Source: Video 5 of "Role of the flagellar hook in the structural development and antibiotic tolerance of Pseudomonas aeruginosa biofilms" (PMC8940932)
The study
The authors compare the bacterium Pseudomonas aeruginosa MPAO1 wild type with a knockout lacking flgE, the flagellar hook gene. They examine motility, adhesion, biofilm growth and antibiotic response in plates and in a microfluidic flow chamber.

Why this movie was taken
It is the wild-type film of a pair on twitching (a form of surface motility) on glass; its partner shows the flgE knockout. No antibiotic is named. The view looks like unstained bright field, so there is no fluorescent marker; single panel. In the paper's flow experiments, bacteria are injected over glass for 1 h, then sterile M9 medium flows for 40 h at room temperature; this movie's exact settings, flow direction and frame interval are not stated. The printed clock runs from 0.0 to 39.7 h. Scale bar 10 µm. The caption and file order both give Video 5, but the long clock would also suit the wild-type biofilm growth film (Video 1); strain and surface would be the same.

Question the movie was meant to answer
Do wild-type cells move on the glass, in what way, and how does the population on the surface change with time?

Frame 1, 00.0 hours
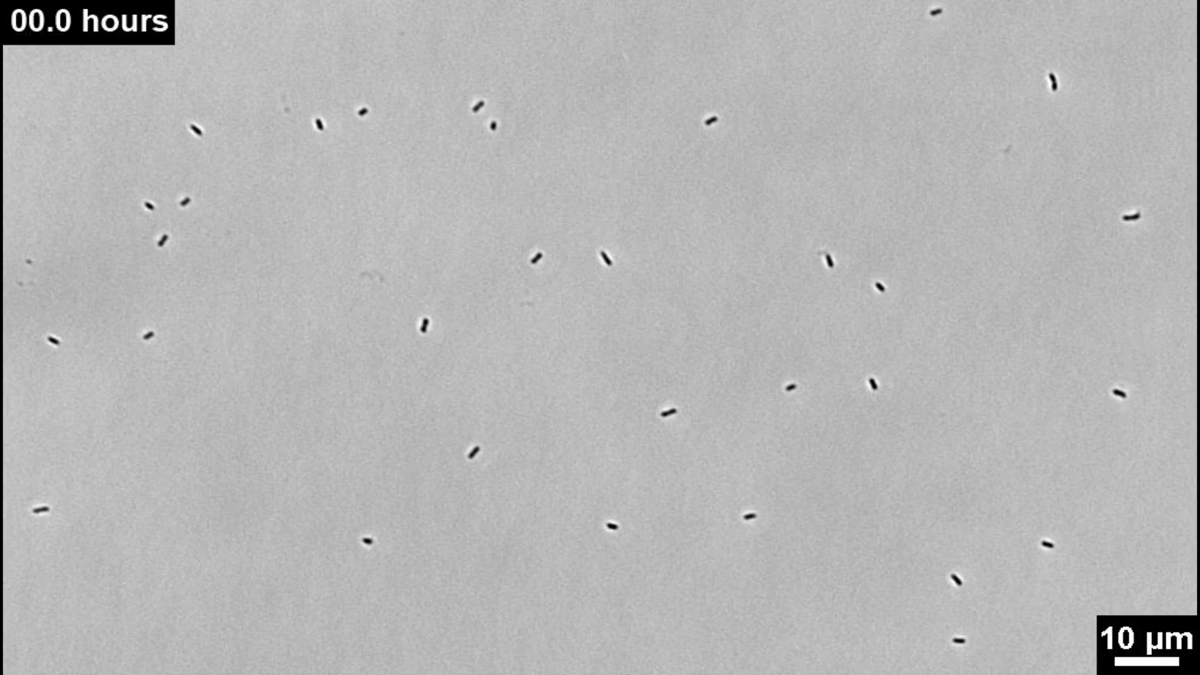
These wild-type *Pseudomonas aeruginosa* cells are at the founding stage of surface life: about 30 single rods, mostly 1.7–2.8 µm long, lie scattered over otherwise bare glass, with no clusters or visible matrix. Most lie flat and in sharp focus, as expected of cells attached along their sides, although one frame cannot separate firm attachment from a brief visit. Their long axes point in many directions, so flow has not obviously aligned them. A few longer, bent or pinched rods are probably close to dividing.

From other work, this species swims with a single polar flagellum, whose hook, built of FlgE, couples the motor to the filament. On surfaces, type IV pili extend, grip and retract, dragging the cell along in twitching or tipping it upright to walk. Surface contact also tends to raise cyclic-di-GMP, which favours adhesion and matrix production over motility. Wild type has both machines, so the film sets a baseline for the hookless mutant, which should lack working flagella but could still have pili.

The test is whether these founders crawl, detach or stay and divide. Crawling would spread daughters apart, whereas staying put would build compact colonies. Cell number alone will not distinguish growth from new arrivals.

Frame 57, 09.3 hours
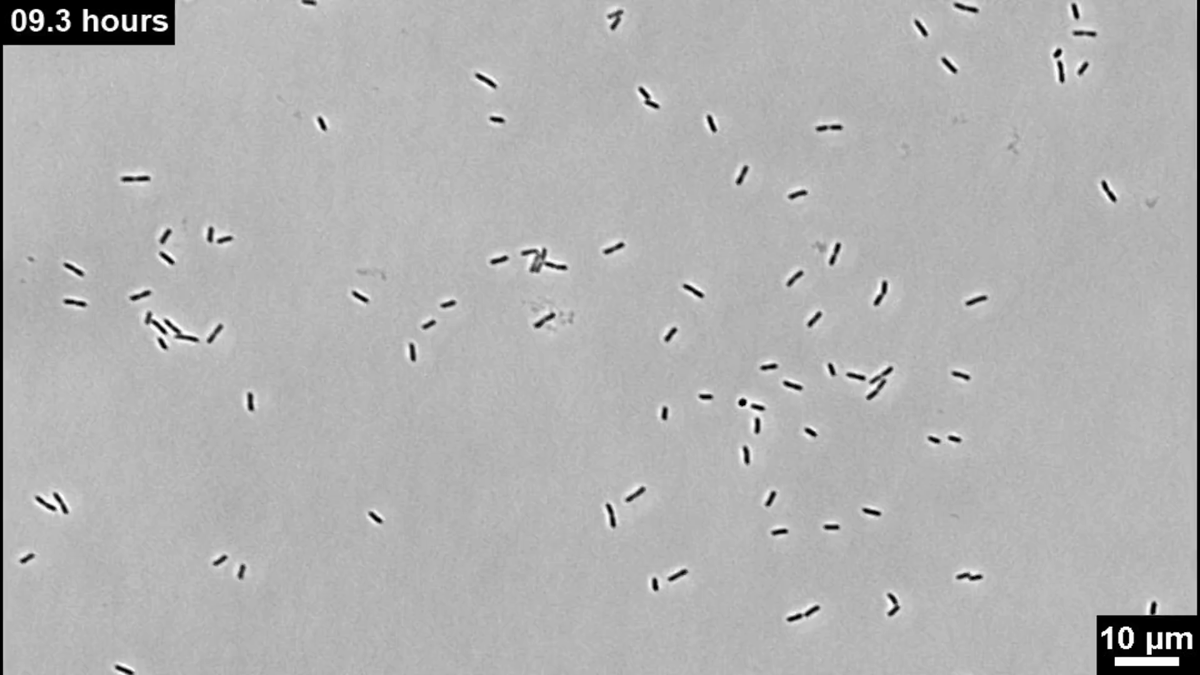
The founders grow, divide and become steadily more mobile, spreading as single cells: about 30 rods have become roughly 85–90. They lengthen first, from about 2 to 3 µm by 1.3 h; the first sisters hinge apart at about 1.7 h and several more pairs by 2.5 h. The count still stays near 30 for about three hours because some rods leave, including both members of one newly divided pair. Many rods are now about 3–4 µm long, so the founders were probably small, nutrient-limited cells resuming growth.

Many daughters first form a V, still touching at one pole, and then part; one pair is about 11 µm apart within half an hour. Division alone pushes sisters only about a cell length, so these cells are moving. In ten minutes only about 6% of rods shift more than 1.5 µm during 1–3 h, but nearly a third do by 8–9 h. The larger steps tend to follow the rod's long axis and go in many directions, with only a slight common bias. Pilus-driven twitching fits this better than drift, although detachment and reattachment could explain the longest jumps. In other work, early *P. aeruginosa* sisters also separate, and the daughter that leaves after division is usually the one that inherited the flagellum (PMC8125057).

Some lineages linger in loose groups, so spreading is uneven. One round dark profile may be a rod standing on its pole.

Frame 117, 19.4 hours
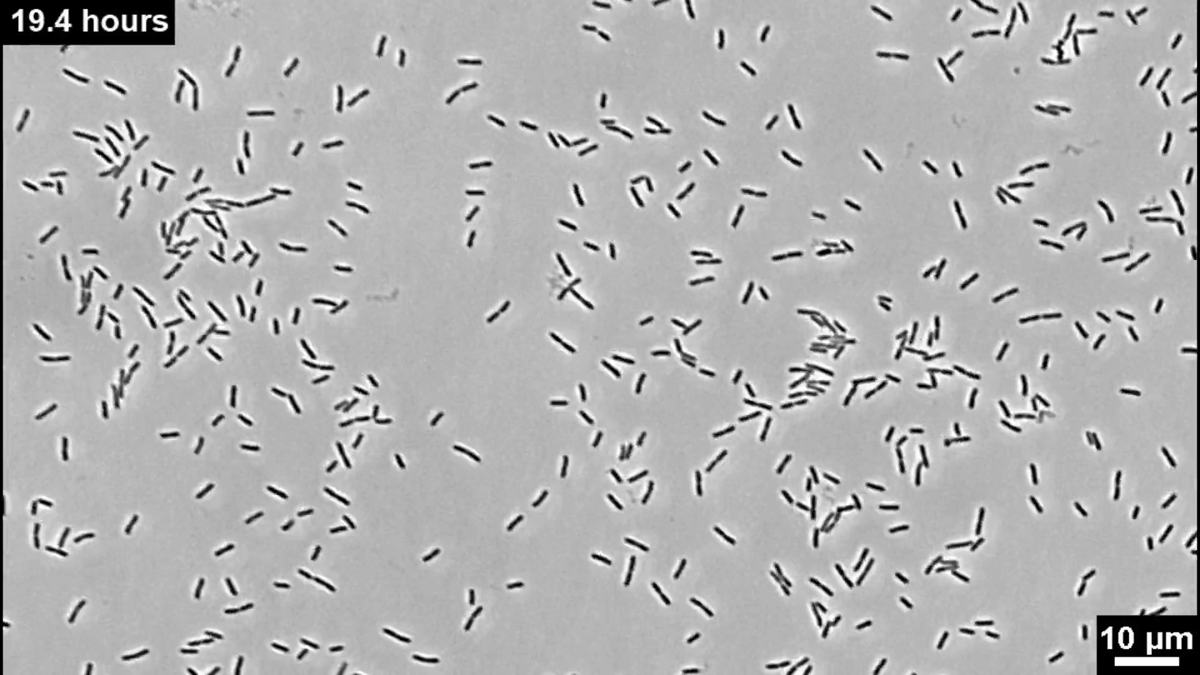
The population is growing by division while staying mobile, so it spreads over the glass as a loose single layer rather than building compact colonies. Roughly 85–90 rods become about 400–430 in ten hours. Net growth is slow at first: the population takes about 6 h to double until about 12.7 h, with a short pause near 11 h, and then about 3.5–4 h. Dividing pairs stay common during the slow phase while some rods vanish from one frame to the next, so departures were probably offsetting part of the births.

Small groups form and mostly come apart. The cluster around the central debris has largely dispersed by 17.7 h, and a stream of rods touching end to end and side by side has reorganised by 19.4 h. The left-hand neighbourhood behaves differently: it still holds nearly a fifth of the rods on a tenth of the glass, much as at 9 h, although its members keep changing places. Local births there apparently keep pace with spreading. Growth alone should enlarge clusters without rearranging them, so this turnover strengthens the case for twitching.

Contact between neighbours may now help rods align and move together, as known in other *P. aeruginosa* films. New side-by-side rafts are appearing where cells are dense, while a sparse central strip probably reflects uneven founding and local growth. Some rods in rafts look pale or doubled, through movement or frame blending, so stacking is unproven.

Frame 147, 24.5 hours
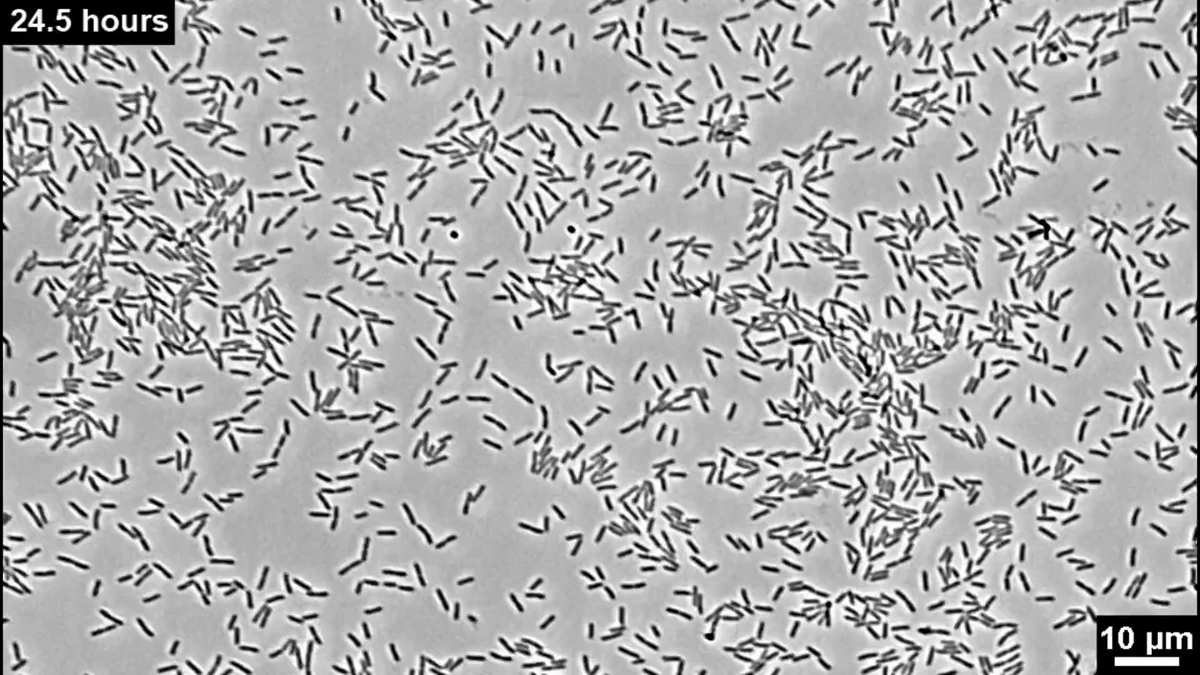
The population is now multiplying fast enough to colonise most of the glass, with about 400–430 rods becoming roughly 1,200–1,400 in five hours, a net doubling time of about 3 h. Births clearly outpace departures, although arrivals cannot be excluded. Daughters still spread: the sparse central strip has filled with separate rods in many orientations, and most small groups keep changing shape, so twitching probably continues alongside division. Bare patches between crowded areas, still about a third of the field, show that this movement does not even out density.

Right of centre, rods meet at their poles from about 22 h and form a star-like cluster that is clearest at about 23.9 h. The place stays crowded, but the rods within it keep rearranging, and the radial pattern has loosened by 24.5 h. Polar adhesion, sticky matrix or simple crowding could hold them there for a while; no matrix is visible. Dark crossings there may be overlapping cells, perhaps the first lifting off the monolayer. Two round profiles elsewhere are probably rods standing on a pole, as pilus-driven walking or detachment could produce.

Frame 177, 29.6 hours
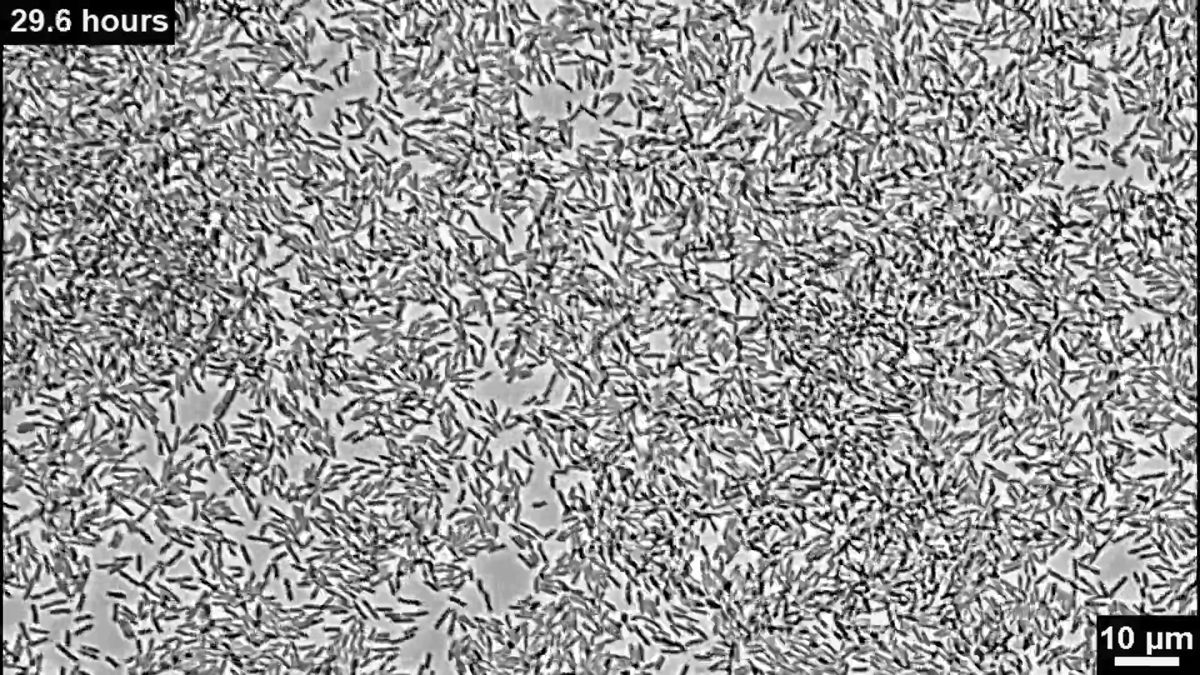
The wild-type population is going from a spreading monolayer to a nearly continuous cover that is probably beginning to stack. Roughly 1,200–1,400 rods become some 3,000–4,000 in five hours, a net doubling time of about 3–4 h, though overlap makes this count rough. Clearly bare glass shrinks from about a third of the field to about one hundredth. Any slowing of growth is within this uncertainty, so flowing medium probably still feeds the cells adequately.

The densest areas at 24.5 h, on the left and right of centre, remain the densest: local births now outpace dispersal. From about 27–28 h, rods there cross and many show only short, dark profiles, consistent with cells tilting upright or lying over one another as neighbours squeeze them. These areas also darken while the glass in the remaining gaps keeps its brightness, so the cells themselves, not the lamp, are blocking light. The single layer I described earlier probably no longer holds in these patches. No matrix is visible, and pale rods among neighbours are probably a contrast effect of crowding.

Elsewhere, bare glass fills with separate, variously oriented rods, which fits continued twitching, but crowding now prevents following individuals. The star-like cluster has merged into the surrounding crowd.

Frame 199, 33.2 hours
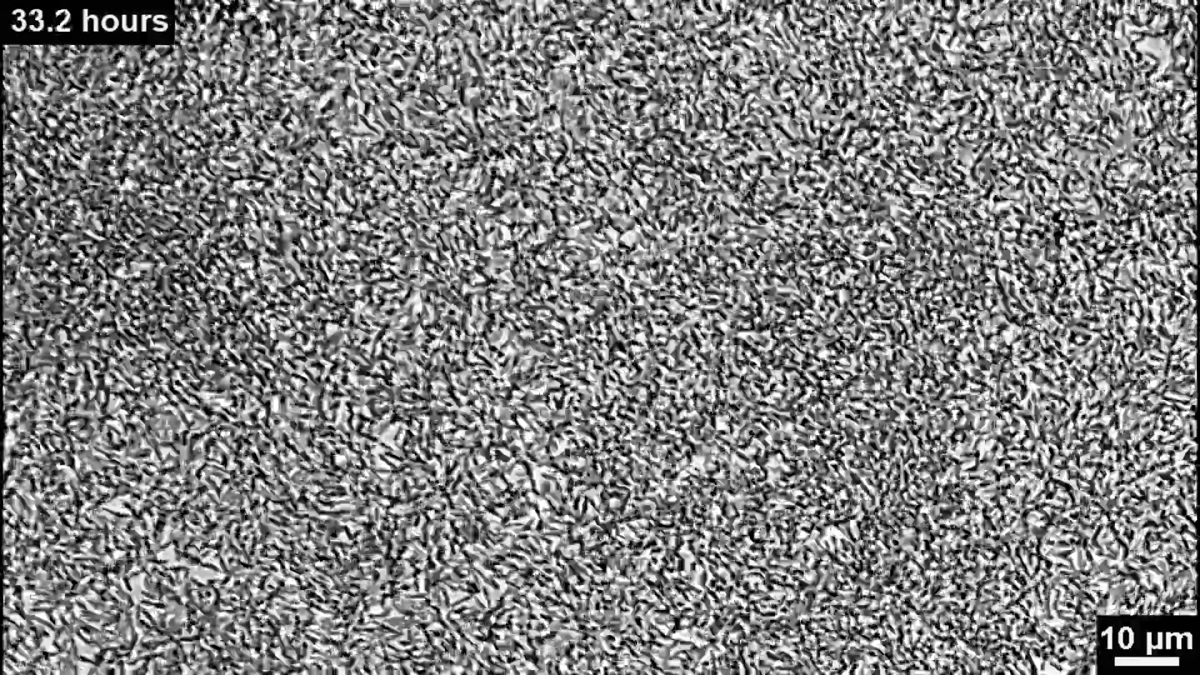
The wild-type cells have now closed over the glass, so growth is shifting from claiming free surface to packing into a crowd. Gaps that were many cells wide at 29.6 h shrink steadily, are few by 31.4 h and nearly gone by about 32 h, leaving only slits by 33.2 h. That is roughly one doubling time at the earlier rate, so continued division could account for the closure without mass arrival. I can no longer count cells.

The short, dark profiles that marked the early dense patches now extend across much of the field, and the left patch has become the most blurred. Crowded rods are probably tilting or overlapping there, with some above the focal plane, although one focal plane cannot prove layering.

Neighbours remain mostly disordered, without the large aligned domains that dividing, immobile rods often form. Earlier twitching may have mixed them, but tilting also breaks alignment, and current movement cannot be tracked.

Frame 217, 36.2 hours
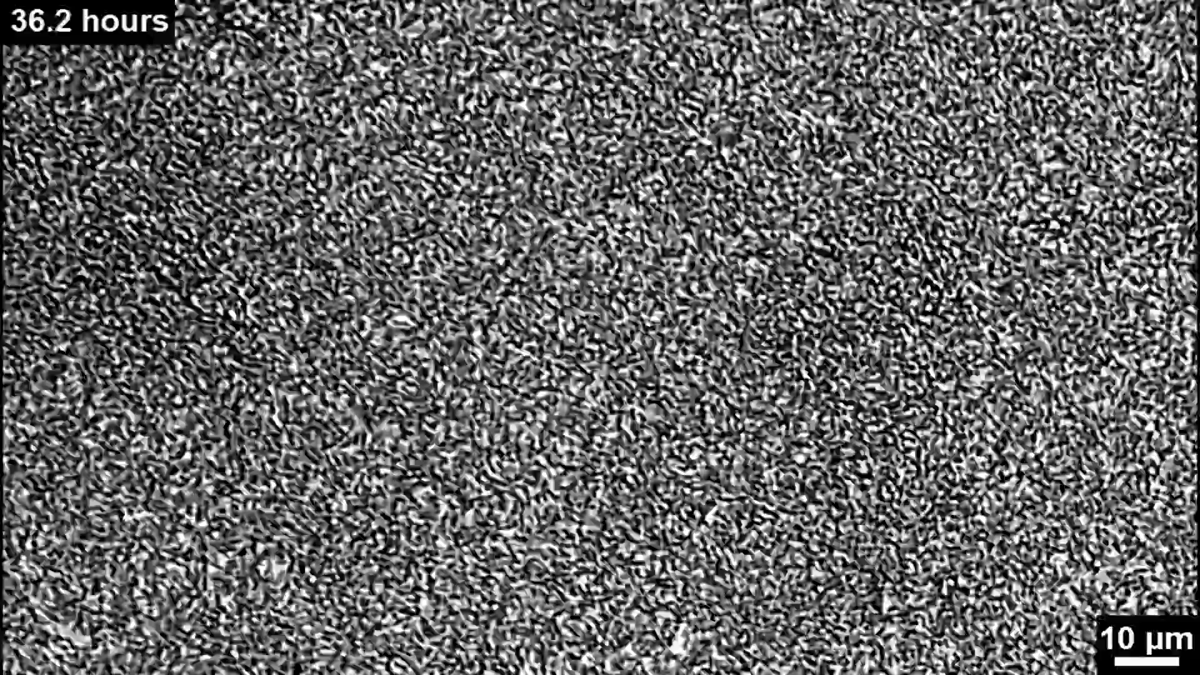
The wild-type cover is now probably thickening: with almost no free glass left, daughters can add to it only by squeezing in, tilting or lying over neighbours. The last slits, mostly near the lower left, close by about 34.5 h, and the long, flat rods there give way to the short, crowded profiles seen earlier in dense patches. The layer darkens steadily throughout these three hours, by about a fifth overall, most strongly in the early dense patches at the left and, more weakly, right of centre. This patchiness fits more cells scattering light there; with no bare glass left as a reference, focus or lamp drift could add to it.

No gaps reopen, so growth at least matches any loss. In other *P. aeruginosa* biofilms, Psl polysaccharide and extracellular DNA hold such layers together and deeper cells run short of oxygen; neither is visible here.

My reading of short profiles as tilted cells now needs caution, because overlapping rods give the same texture. For the same reason, twitching can no longer be judged.

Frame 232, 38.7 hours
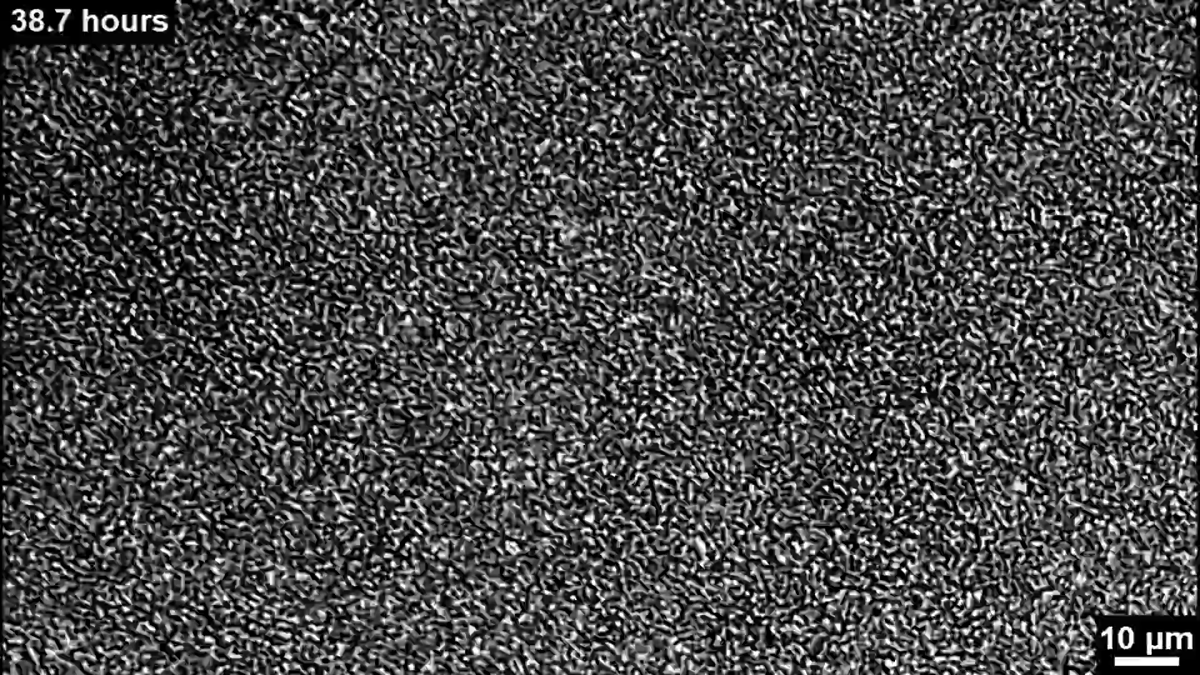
The wild-type cover is probably still thickening, with new cells going into depth because no glass is left to claim. The layer darkens steadily, by about 30% in these 2.5 hours, somewhat faster than in the previous three. All regions darken together, and the left, already darkest, loses proportionally the most, so late-filled regions are not catching up with the early dense patch. The pattern laid down by the founders' crowded neighbourhoods therefore persists in the layer. More cells scattering light would do this; the field-wide change means lamp or focus drift could contribute.

No holes open and no sheets peel away, so there is no sign of the hollowing or mass dispersal known from some mature *P. aeruginosa* biofilms. Slower growth in crowded, oxygen-poor layers is possible but cannot be measured here.

The short profiles that I read as tilted cells are now nearly uniform bright and dark squiggles. Stacked cells bending light could produce these, so they no longer report individual cell shape or posture. The evidence for twitching therefore rests on the earlier, sparse stages.

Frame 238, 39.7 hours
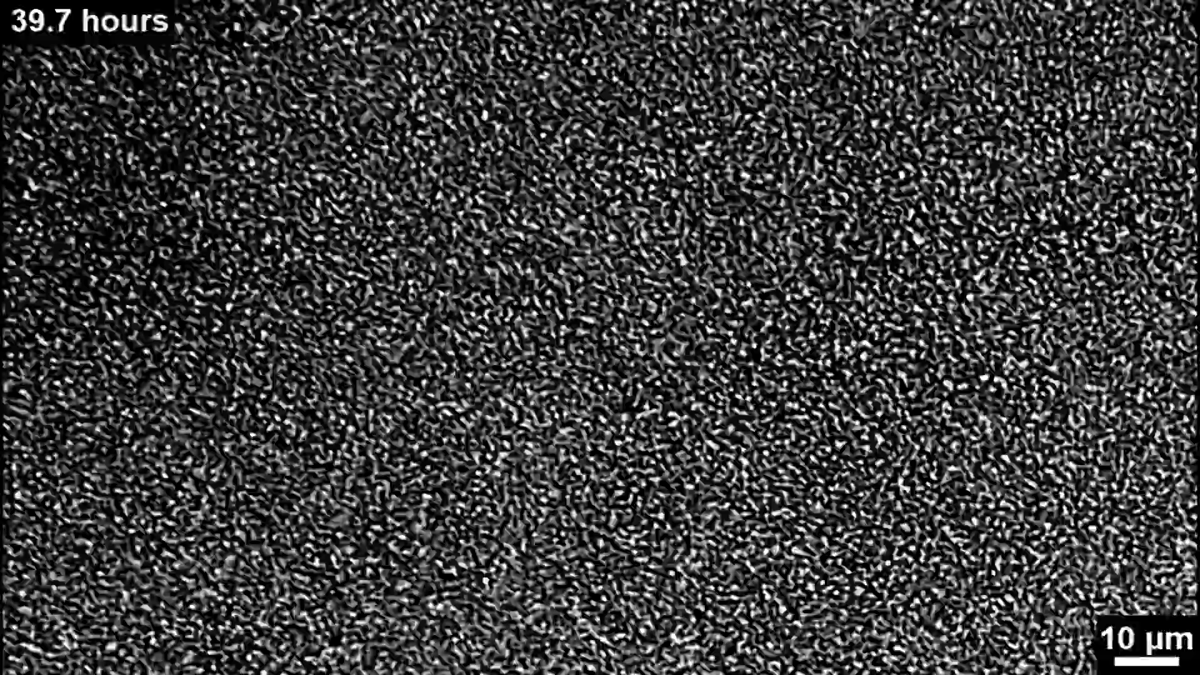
The wild-type cells hold a closed, probably multilayered cover through this last hour, and it is probably still thickening. The layer goes on darkening without a pause, by about another sixth, again proportionally most at the left. If scattering by added cells causes this, growth has not reached a visible plateau, although lamp or focus drift cannot be excluded. One hour is only about a third of the fastest doubling time seen earlier, so slower growth is neither shown nor ruled out. No gaps open, so any cells leaving are too few, or too quickly replaced, to expose glass.

The fine texture rearranges within about ten minutes. Cells shifting inside the layer could do this, but so could focus drift or video compression, so it is not evidence of motility.

Overall, the film answers its question best before crowding: wild-type daughters separate, probably by twitching, and spread as a loose monolayer, then division closes the glass by about 32–34 h. In the *flgE* partner film the hookless rods also move apart on glass, so a working flagellum is not needed for such spreading. A pilus mutant would test whether pili drive it.

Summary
Wild-type *P. aeruginosa* colonises glass by coupling division to dispersal of daughters. At 0 h about 30 short, scattered rods lie on bare glass. They lengthen at once and first divide at about 1.7 h, but departures keep the count near 30 until about 3 h; it reaches 85–90 by 9.3 h. Sisters hinge apart, and one pair is about 11 µm apart within half an hour. Net growth is slow from 9 to 12.7 h (doubling in about 6 h) although cells keep dividing, so departures probably offset part of the births. The population next reaches about 400–430 at 19.4 h and 1,200–1,400 at 24.5 h, as a loose monolayer whose small groups mostly form and dissolve, while the founders' crowded neighbourhood on the left stays dense. By 29.6 h some 3,000–4,000 rods nearly cover the glass, and crossing rods in the densest patches suggest stacking. Gaps are nearly gone by about 32 h, and the last slits close by about 34.5 h. The layer darkens from about 26 h to the end, probably because it thickens. Glass in the gaps keeps its brightness until about 31 h, which argues against lamp drift up to then. No matrix, hollowing or mass dispersal is visible.

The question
Largely answered. Wild-type cells move on the glass, and more of them do so with time: rods shifting more than 1.5 µm in ten minutes rise from about 6% (1–3 h) to nearly 40% (11–13 h). Larger steps tend to follow the rod's long axis and point in many directions, which fits twitching better than drift. Detachment and reattachment could explain the longest jumps, and neither pili nor flagella are visible. Crowding prevents tracking by 29.6 h. The population change is clear: scattered founders (0 h), loose monolayer (19.4 h), near-complete cover (29.6 h), closed and probably multilayered cover (36.2–39.7 h). In the partner film, hookless rods also separate and move, with about a quarter shifting this far at 5–8 h, so a working flagellum is not required. One field per strain cannot rank the two, and the role of pili needs a pilus mutant.

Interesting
First, net doubling time falls from about 6 h (9–12.7 h) to about 3.5–4 h by 19.4 h and 3 h by 24.5 h. Descendants may become better at staying attached; in other work, surface-sensing lineages gain such a memory through cAMP and pili (PMC8125057). Faster division or new arrivals could also explain it. Confidence is high for the trend, low for the cause; lineage tracking with a cAMP reporter and effluent counts would test it.

Second, the hookless partner field starts with fewer rods yet doubles in about 2 h (7.5–17.5 h) and closes the glass by about 25–26 h. Elsewhere, about 90% of daughters that detach after division carry the inherited flagellum (PMC8125057), so hookless daughters may simply leave less often. Confidence is low, with one field each and possibly unequal conditions; tracking daughter fates in replicate channels would test it.

Third, crowded rods remain disordered at 29.6 h, without large aligned domains. Twitching may keep mixing neighbours, or tilting may break alignment. Confidence is high for the disorder, low for the cause; compare a *pilA* mutant at equal density, using confocal imaging.

